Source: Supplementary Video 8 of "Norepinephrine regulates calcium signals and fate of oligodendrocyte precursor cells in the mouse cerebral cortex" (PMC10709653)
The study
The authors image calcium in OPCs in awake mice, brain slices and culture, and use drugs and engineered receptors to ask what controls these signals and whether they bear on OPC fate.

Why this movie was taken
It is a check of a chemogenetic tool. A primary OPC, isolated from the cortex of 4-5-day-old mouse pups, carries the calcium sensor GCaMP7s (brighter when calcium rises) and mCherry-hM3Dq, an engineered Gq-coupled receptor whose designer ligand is CNO. Left: pseudocoloured GCaMP7s over time, with clock and condition label. Right: average mCherry image (grey, static, showing cell shape), overlaid in green with the calcium microdomains (CaMs), regions mapped by analysis software; their count is printed as #CaMs. Two-photon imaging at 3.1 frames/s, clock 0 to about 588 s. Baseline until about 296 s, then CNO (10 µM) in the bath. Scale bar 20 µm.

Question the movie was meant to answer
Does calcium activity in this cell, in its body or its processes, differ between baseline and CNO, and if so where, when and how?

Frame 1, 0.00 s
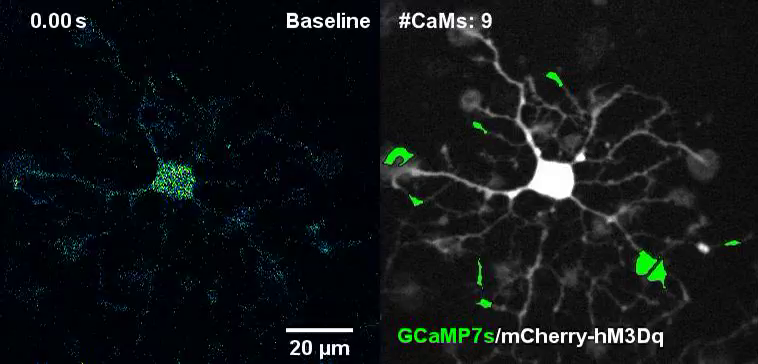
The cell is a cultured cortical OPC at rest, a progenitor that can divide or become a myelinating oligodendrocyte. Its compact soma sends out several branched primary processes, which thin into fine twigs, and some end in faint rounded expansions, probably flattened membrane sheets. In OPCs generally, calcium enters through membrane channels and leaves the endoplasmic reticulum through IP3 receptors. Thin processes hold little cytosol, so even a small flux can make a local transient that need not reach the soma.

The experiment will recruit one of these routes on demand. CNO should activate hM3Dq, and Gq should then drive phospholipase C to make IP3 and release stored calcium. The mCherry tag outlines soma and branches, so the receptor probably spans much of the arbor.

At this moment, GCaMP7s is dim and grainy in the processes and stronger in the soma. The soma's thickness and sensor content could explain that difference, so it does not show higher calcium there. No process stands out as a clear transient in this single frame. The nine mapped microdomains, which mark the sites detected as active now, lie on or near distal processes, with none in the soma. Spontaneous activity at this instant is therefore local and peripheral.

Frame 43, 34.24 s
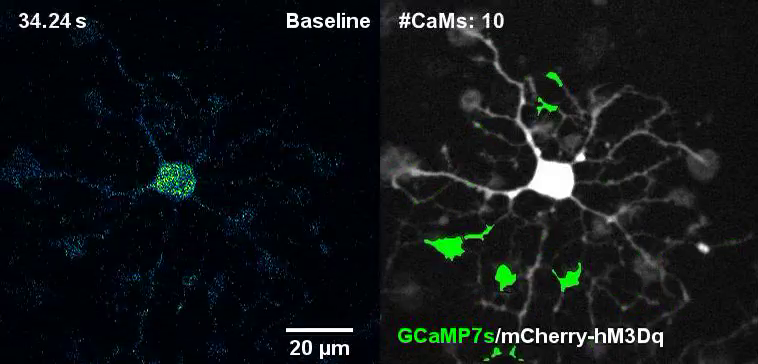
The resting OPC makes small calcium events that switch on and off independently across its arbor, without any drug or visible neighbour. The mapped domains change with time, so they follow activity from moment to moment. In cultured rat oligodendrocytes, similar spontaneous transients stay in the processes, spare the soma and depend on store-operated entry and store release [PMC7438061].

The count runs from 9 to 16 at about 16 s, falls to 2 at 29 s and is back to 10 by 34 s. Early activity in the distal lower-right expansion gives way to domains in the lower branches and a lower-left sheet. Some twigs stay active for over 15 s, and one upper twig falls silent and becomes active again, so certain sites may be primed, perhaps by local channels or store release sites.

No domain appears in the soma, whose GCaMP7s signal stays steady, so these events remain compartmentalised. The raw rises are barely above the grain, so weak domains could include noise. Their source in this cell, membrane entry or stores, cannot be told here.

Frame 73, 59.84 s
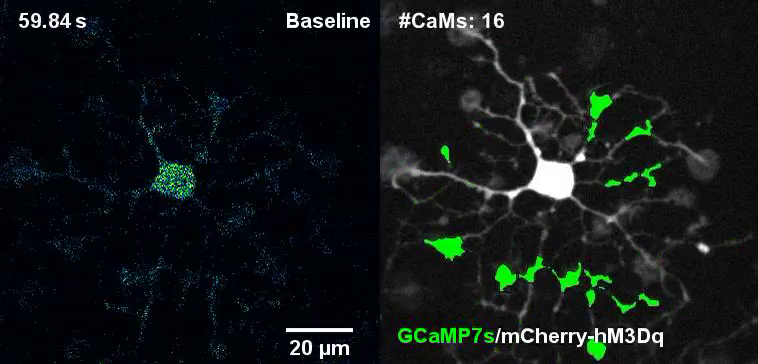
The resting OPC keeps a group of neighbouring lower branches active while other parts of its arbor take turns. Two lower sheets stay mapped from 34 s to 60 s, and the process between them joins by 39 s; its stretch nearer the soma drops out by about 51 s while the outer part persists. Such long activity suggests repeated or sustained local calcium entry or release rather than one brief puff. The lower-left sheet falls silent near 39 s and is active again by 46 s, another sign of a reusable site.

From about 51 s, domains appear in the lower-right twigs, and by 56 s in the upper-right branch, where GCaMP7s also rises faintly. A right-hand twig follows by 60 s. Neighbouring twigs could be passing calcium along or simply firing close together; the mapped outlines are too fixed to show a travelling front.

The count of 16 only matches the earlier peak, so it is fluctuation within baseline. The soma still has no domain.

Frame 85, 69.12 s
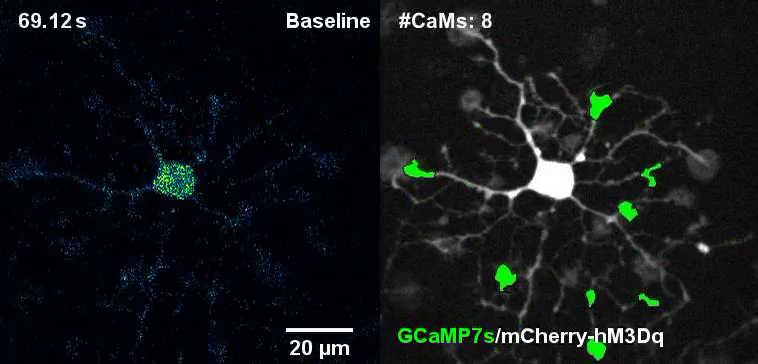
The resting OPC winds down most of its local calcium activity, branch by branch. The count holds at 15–16 until 65 s, then falls to 8, still within the earlier baseline range of 2–16.

The lower group ends piecemeal. One of its two long-lived sheets drops out by 61 s and the process between them by 66 s, while the other sheet stays mapped, now for about 35 s. GCaMP7s decays far faster than that, so sensor lag cannot explain the persistence; this site probably receives sustained or repeated calcium supply. Elsewhere, pumps into the endoplasmic reticulum or out of the cell probably outpace a fading supply.

The lower-left sheet also ends by 66 s, and several lower-right twigs by 67.5 s. That clustering could reflect a shared influence or chance, because new sites still start: the left process's end by 65 s and a spot off the lower-right process by 69 s. Activity thus shifts location as it declines, and the soma again has no domain.

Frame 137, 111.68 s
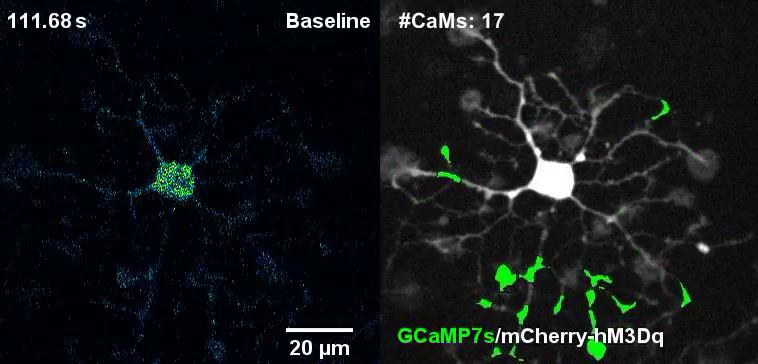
The resting OPC moves its local calcium activity from upper branches to lower ones, then recruits many small lower twigs, still without drug. The count falls to 4 at 73 s, wavers between 5 and 10 until 99 s, then rises to 17. The last value barely exceeds the earlier 16, so it sets the baseline range rather than marking a change of state.

Around 77–84 s, upper twigs and a stretch of the upper-right branch are active together with a broad branch point on the neighbouring upper process, where GCaMP7s nearly doubles; the branch point falls silent after 92 s. The far upper-left tip is active at 90–100 s; most domains then lie in the lower arbor. With no domain in the soma, this looks like separate sites firing, perhaps sharing a regional influence, rather than a wave crossing the cell.

One lower sheet is mapped without a break, and its GCaMP7s stays raised, strengthening the case for sustained or repeated supply. The lower-right expansion and a left twig each fall silent and reactivate, further evidence of reusable sites.

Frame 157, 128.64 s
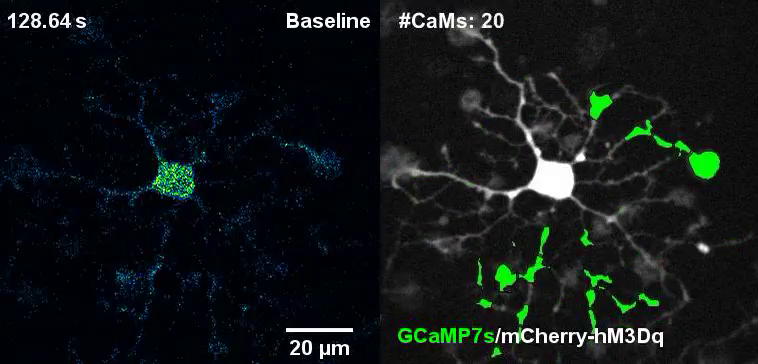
The resting OPC produces its clearest spontaneous event so far, in the upper-right branch. Its round terminal sheet is mapped by 126 s, the process just behind it by 127 s, and by 128.6 s about 20 µm of process has joined. GCaMP7s now visibly outlines both, so this is more convincing than the grain-level domains.

GCaMP7s climbs in the sheet and the adjoining process within about a second of each other, while the stretch nearer the soma joins last. That suggests calcium starting at the tip and spreading inward, perhaps by diffusion with regenerative release from internal stores, although separate local starts remain possible. The sheet itself was not mapped before, but stretches of its process were active at about 53–63 and 77–95 s, so this branch contains reusable sites. The signal stops short of the soma, which still has no domain.

The neighbouring upper branch point, silent since about 92 s, starts again in the same window, which could mean shared influence or coincidence. Meanwhile the left-hand sites end one by one, and the long-lived lower sheet persists. The count reaches 20, near 114 s and again now, a new baseline high without drug, but one active process mapped as several pieces inflates it.

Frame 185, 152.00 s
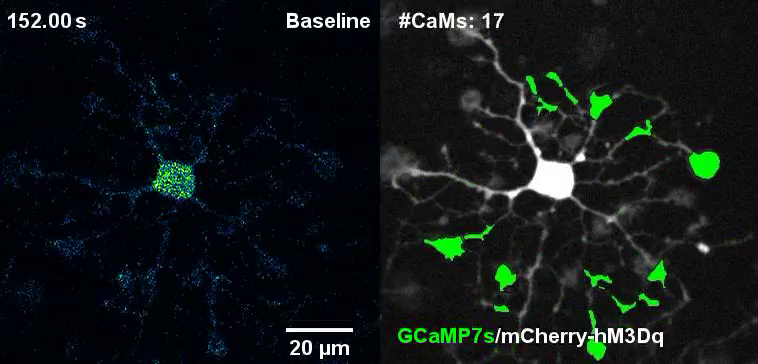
The resting OPC carries its upper-right event inward and then ends it piece by piece while starting new ones elsewhere. The stretch nearer the soma reaches half its rise about 5 s after the terminal sheet, which supports slow spread from the tip rather than mere detection order. The sheet and process stay mapped until 140 s, but by 145 s the connecting process has dropped out, leaving the sheet and a patch nearer the soma. The process may clear calcium faster because its membrane is large relative to its volume, or the sheet and the patch may each have their own supply; ending in separate segments argues for semi-independent compartments.

By 140 s, the reusable lower-left sheet and the process behind it are active, and GCaMP7s rises in both within about half a second, to more than twice its earlier level; no direction is resolved. Upper twigs join by 145–148 s, and lower-right twigs that had fallen silent return. The count briefly reaches 25, a new drug-free high, then falls to 17 as the central lower process ends. The peak is therefore overlap of local episodes, not a whole-cell response. The long-lived lower sheet persists, and the soma still has no domain.

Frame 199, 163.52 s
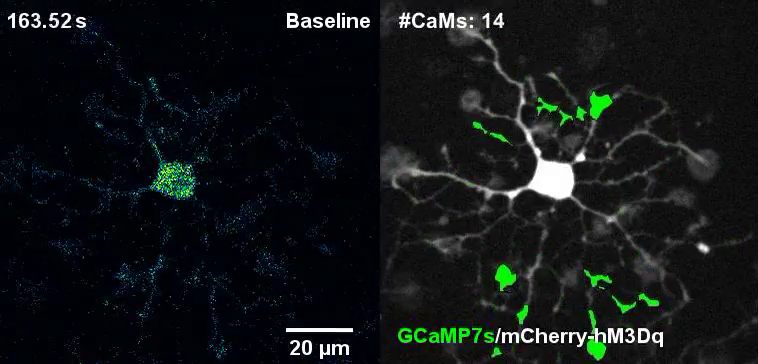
The resting OPC closes its two largest current episodes and shifts activity toward fine upper twigs. In the upper-right branch, the terminal sheet falls silent between 155 and 158 s, after roughly 30 s of activity, and the patch nearer the soma ends by 162 s. At lower left the process drops out by 162 s and its sheet by 163.5 s. In both branches, part of the connecting process went quiet before the sheet, which fits faster clearance in thin processes, although weaker signals there would also cross the threshold sooner.

Meanwhile, a twig below the soma is mapped only briefly, from about 153 to 158 s, and a central lower segment starts by 158 s. By 162 s, two small upper sites fill much of the gap between domains already active there, and an upper-left twig joins. Local recruitment between neighbours is possible, but no moving front is resolved. The count slips from 18 to 14, within baseline, and the soma still has no domain.

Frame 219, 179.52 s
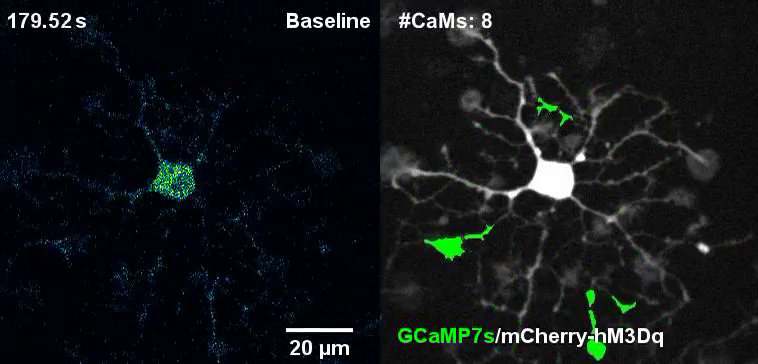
The resting OPC lets much of its scattered twig activity lapse, then reactivates the lower-left branch, so the count falls from 14 to 8, still within baseline. An upper patch ends by 165 s, the upper-left twig by 174 s, and most lower-right sites also drop out.

The lower-left sheet, silent since about 163 s, is active again by 174 s, with GCaMP7s about 30% above its usual level. About 9 µm of process on its somal side is mapped at 179.5 s, but GCaMP7s hardly rises there. This event therefore stays largely within the sheet, and the later mapping of the process is too weak to show calcium travelling inward.

Neither large lower sheet now has unbroken activity: the lowest is unmapped at 168 s but back by 171 s, probably hovering near threshold, and the other ends by 179.5 s after more than two minutes. This weakens the idea of uninterrupted calcium supply there. The soma still has no domain.

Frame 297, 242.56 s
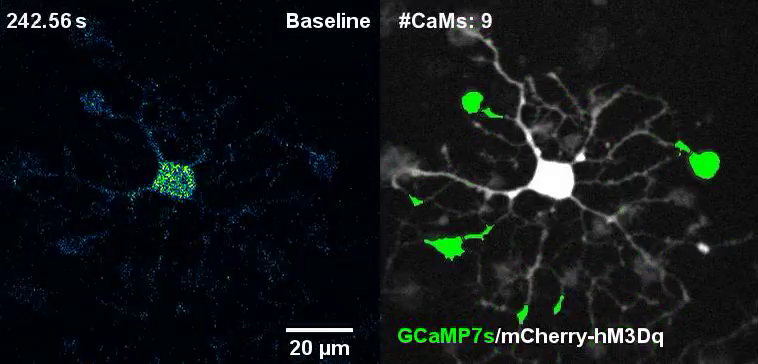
The resting OPC nearly falls silent, then reactivates well-separated terminal sheets within about 10 s. The count goes from 8 at 201 s to 10 at 206 s, down to 1 at 225–227 s, a new low, and is back to 9 by 242.6 s, so lulls and recoveries this large happen without CNO.

At 210.6 s, sheets at the far upper-left tip and in two lower branches are mapped with their adjoining processes. By 221 s all three processes have dropped out while the sheets remain, and by 233 s those sheets are silent too. The lower-left sheet is then mapped alone, and its process joins by 242.6 s, but GCaMP7s rises in the two within about half a second. Sheets thus outlast their processes without clearly leading them. That fits faster clearance in thin processes, although easier detection of large areas could contribute.

The upper-right sheet and a round upper-left expansion also become active by 242.6 s, with GCaMP7s visibly raised in both; the upper-left expansion rises about a second before the process behind it. They lie on separate branches and the soma has no domain, so a wave through the soma is unlikely; a shared influence or chance could explain the timing.

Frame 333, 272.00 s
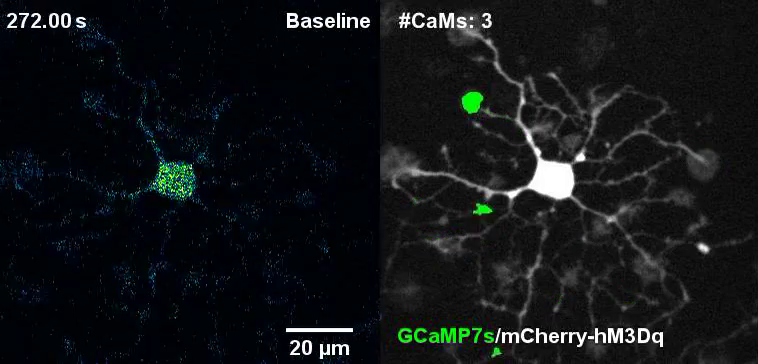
The resting OPC lets its terminal-sheet episodes subside one by one, and the count falls from 9 to 3. At 248 s, the upper-left episode reaches farther inward: a patch appears where its process meets the primary branch, then is gone by 252 s. This fits calcium spreading briefly from the rounded expansion, although independent activity at the branch point is possible. The soma still has no domain.

In all three branches, the process again falls silent before its sheet: upper right by 248 s, lower left by 252 s, upper left by 268 s. The upper-right sheet ends by 257 s and the lower-left one by 268 s, so sheets that started close together do not stop together, suggesting local control of clearance or supply. The upper-left expansion alone persists, now for about 30 s, with faint GCaMP7s.

A small patch near the base of the left branch is new at 272 s. With CNO due about 24 s later, the cell is in another lull; since it recovered from a deeper one without drug, a modest rise in count alone would not show a CNO effect.

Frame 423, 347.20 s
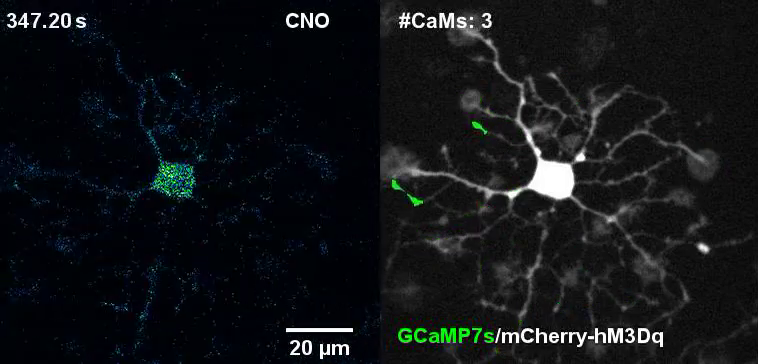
The OPC is almost silent around the switch to CNO, and about 45 s after the label appears its lower arbor begins to brighten. The upper-left expansion ends by 275 s, when no domain is mapped; small upper and lower twigs lift the count to at most 5 before it is 0 again at 295 s. From then to 335 s the map is empty apart from brief single domains. An empty map occurred in baseline too, so this silence need not be a drug effect, and analysing the two conditions separately could also suppress early detections.

Domains return in an upper-left twig at 337 s and beside the left expansion at 342 s, with three mapped at 347 s. GCaMP7s shows more than the map: from about 339–345 s it rises in the lower process, in a sheet beside it and in the lower-left sheet. These sites also fired spontaneously, so another drug-free episode is possible, but this is probably the first response. Gq signalling usually releases stored calcium within seconds of ligand binding, so the delay may be mostly CNO delivery.

The soma does not join: its GCaMP7s is about 15% dimmer than late in baseline, perhaps from bleaching or a focus shift.

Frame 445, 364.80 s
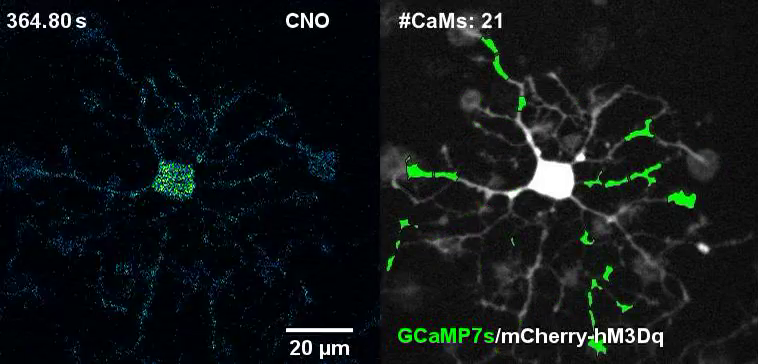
The OPC now recruits calcium activity branch by branch across most of its arbor, probably through hM3Dq. GCaMP7s in the lower process and lower-left sheet has roughly doubled by 353 s. Upper twigs follow, the upper-right branch and its sheet double between about 355 and 361 s, and by 365 s the upper-left and right processes are rising. CNO could raise IP3 throughout the arbor, with each branch responding when its stores cross threshold; uneven drug arrival or receptor density could also set the order.

The map lags and misses much of this. The count stays at 3 until 351 s, then climbs to 8, 12 and 21 by 365 s, still below the drug-free high of 25. The lower-left sheet, the lower process and the upper-right sheet stay unmapped although they are among the first to brighten, so an empty map need not mean silence.

In the upper-left process the distal end is mapped by 355 s and two inner stretches follow by 361 s. The left process is mapped inward by 365 s, when a right-hand process is active to within a few micrometres of the soma. The soma is still at its dimmest, so the response begins in the processes and no wave from the soma started it.

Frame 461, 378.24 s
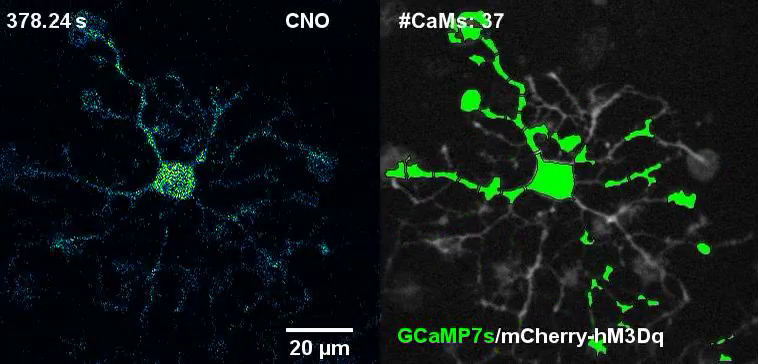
The OPC now shows a response unlike anything in its baseline: calcium activity reaches the soma and joins it to whole primary processes. The soma is mapped for the first time by 371.5 s, about 75 s after the CNO label appeared. The count passes the drug-free high of 25 and reaches 37, although division of continuous processes into pieces inflates it.

In the upper-left process, gaps fill to just short of the soma by 369 s, before the soma itself joins. That order fits an inward spread by IP3-driven store release, or a larger soma crossing threshold later. The left process differs: its inner gaps fill only between 375 and 378 s, after the soma, so one inward wave cannot explain everything. Receptors activated throughout the arbor, with local spread, probably can.

The upper-left expansion and its process also join by 378 s, with visibly raised GCaMP7s. Upper-right and lower-left branches brighten too but stay largely unmapped, so the map probably understates the response.

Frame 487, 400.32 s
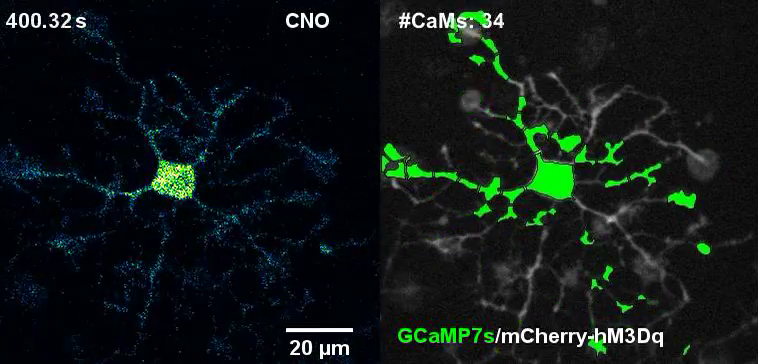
The OPC's first CNO response peaks across the arbor and then ebbs in the upper-left process while its soma keeps climbing. GCaMP7s brightens along the left process from about 380 s, and the soma reaches about 1.5 times baseline by 388 s and 1.6 times at 400 s. Calcium entering from that process could contribute, but receptors on the soma may release local stores independently.

Twigs off the left process join between 381 and 385 s. The count reaches 45 at 388 s, when arbor GCaMP7s is about twice baseline, then falls to 34. In the distal upper-left process GCaMP7s falls from about three times baseline to less than half that; a stretch at the bend drops out by 392 s and part of the tip sheet by 396 s. The round expansion fades more gently and is only briefly unmapped near 400 s. Meanwhile, new twigs start just below the soma by 396 s and to its right by 400 s.

Elsewhere the branches stay raised, so the falling count does not mean that the response is ending. The soma's large volume and rich stores probably slow its clearance, with continuing IP3 production or calcium entry as possible support.

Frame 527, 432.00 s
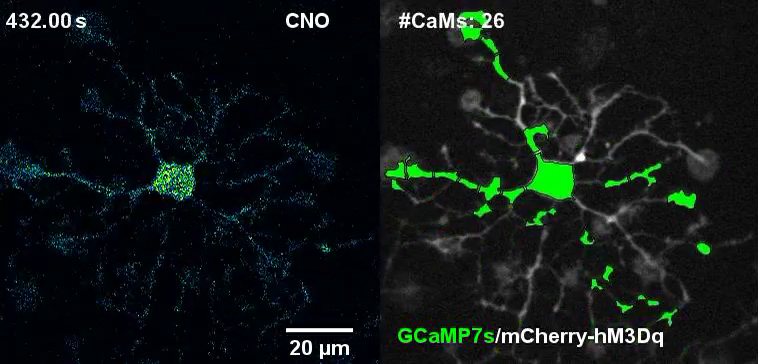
The OPC mounts a second surge under CNO before the response starts to fade, so calcium supply probably renews rather than emptying the stores once. The upper-left process, which had ebbed by about 402 s, doubles again by 409–411 s, some 33 s after its first peak, and its expansion rises with it. The soma climbs on from its earlier level without having fallen and reaches its brightest, about 1.8 times baseline, at 409 s. Both rise within a few seconds of each other, so no direction is resolved. The count climbs from 33 to 44, nearly matching the earlier 45, then falls to 26. Continuing IP3 production with store refilling, or calcium entry, could sustain this.

In the expansion's branch, the process now rises 1–2 s before the expansion, the reverse of the drug-free event near 240 s; calcium or IP3 may be moving outward here.

Fine twigs drop out from about 416 s, and the expansion and its process by 432 s. The soma stays mapped but its GCaMP7s is nearly back to baseline at 432 s, perhaps because pumps are overtaking a weakening supply or the receptors are desensitising. The left process stays bright and peaks separately near 425 s, so branches do not share one time course.

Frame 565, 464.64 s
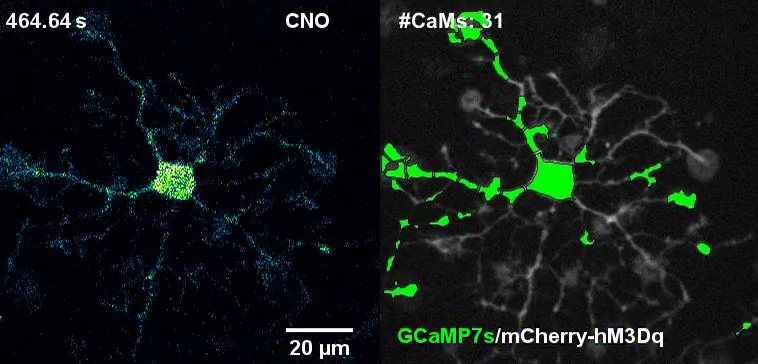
The OPC drives its distal upper-left process through a third CNO surge without its soma, and only afterwards does the soma rise again. The soma is back at baseline brightness near 440 s and drops out of the map at 444 s. At that moment GCaMP7s in the distal process peaks at nearly three times baseline, about 33 s after its previous peak, and an inner stretch joins only briefly. A large calcium rise can therefore stay in one branch.

The soma is mapped again from 445 s and climbs to about 1.5 times baseline by 466 s, its second separate rise. By then the upper-left surge has subsided, and its next rise is only starting, so a simple inward wave does not explain the soma. The left process, whose inner part is high at 447 s, could contribute, or somatic receptors may act on local stores.

Repeated surges suggest IP3-driven release with store refilling, probably helped by calcium entry: in human OPCs, Gq-coupled receptors evoke oscillatory release with store-operated entry [PMC9007940]. The count dips to 20 and recovers to 31. Fine twigs below the left process start by 444 s and return by 465 s with a lower-left sheet. The lower process dims almost to its pre-response level near 443 s and brightens again by 461 s, all unmapped.

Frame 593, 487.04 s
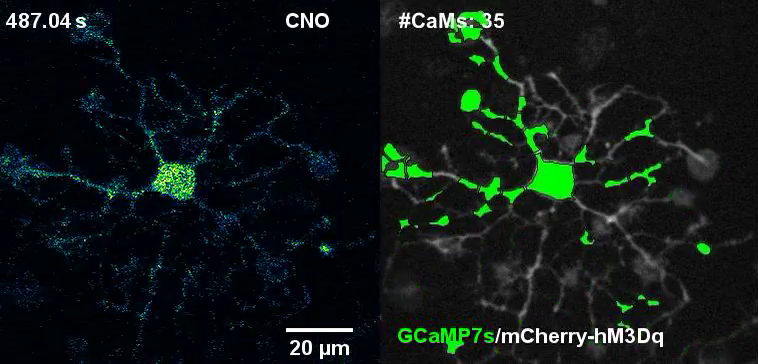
The OPC's soma eases from its second peak to a plateau about a third above baseline, while its branches keep cycling. The soma stays mapped except for a momentary gap near 475 s. The count stays between 31 and 37, so starts and stops nearly balance. That fits continuing IP3 production, with stores releasing and refilling out of step in different branches and calcium entry possibly helping.

The distal upper-left process peaks again near 476 s, about 33 s after its last peak, this time while the soma is falling. The upper-left expansion and its process join between 471 and 476 s, GCaMP7s in the expansion rising to more than twice its trough. The process rises about 2 s before the expansion, as in the earlier CNO surges, so calcium or IP3 could be moving outward, although the expansion's own receptors may simply respond later. An upper-right twig and lower-right twigs start by 467.5 s and a bottom sheet by 471 s, while a small right-hand terminal spot brightens distinctly from 476 s.

At lower left, fine twigs end by 476 s but their neighbouring sheet lasts until about 484 s. A stretch of the left process drops out by 484 s while GCaMP7s remains visible there, so the gap marks a threshold crossing, not silence.

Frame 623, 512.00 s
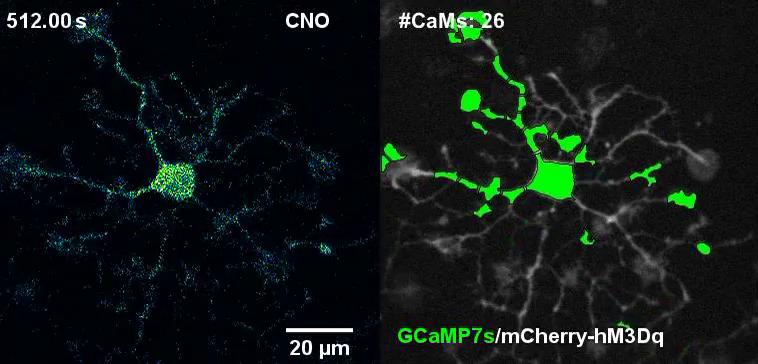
The OPC renews calcium in its soma a third time under CNO, then starts to lose peripheral activity. The soma brightens from about 490 s to nearly 1.8 times baseline at 501 s and falls to 1.3 times by 512 s, so the plateau was a pause between rises. GCaMP7s also strengthens along the upper-left process by 496 s, when the gap at its bend fills, but no direction is resolved. Repeated IP3-driven release with store refilling remains the likeliest source, perhaps supported by calcium entry.

A sheet above the soma and a right-hand one join by 491 s and persist, while the count peaks at 38 and falls to 26. The right process falls silent from its somal end outward between 505 and 512 s, its inner segments dropping towards baseline first. The soma dims over the same seconds, so this loss could follow the soma as easily as reflect local clearance. The upper-left process stays bright meanwhile, so the decline is not cell-wide.

Lower-right and subsomal twigs also lapse. Most of the left distal expansion leaves the map near 512 s, but its GCaMP7s is still about twice baseline, so this is lost detection more than lost calcium.

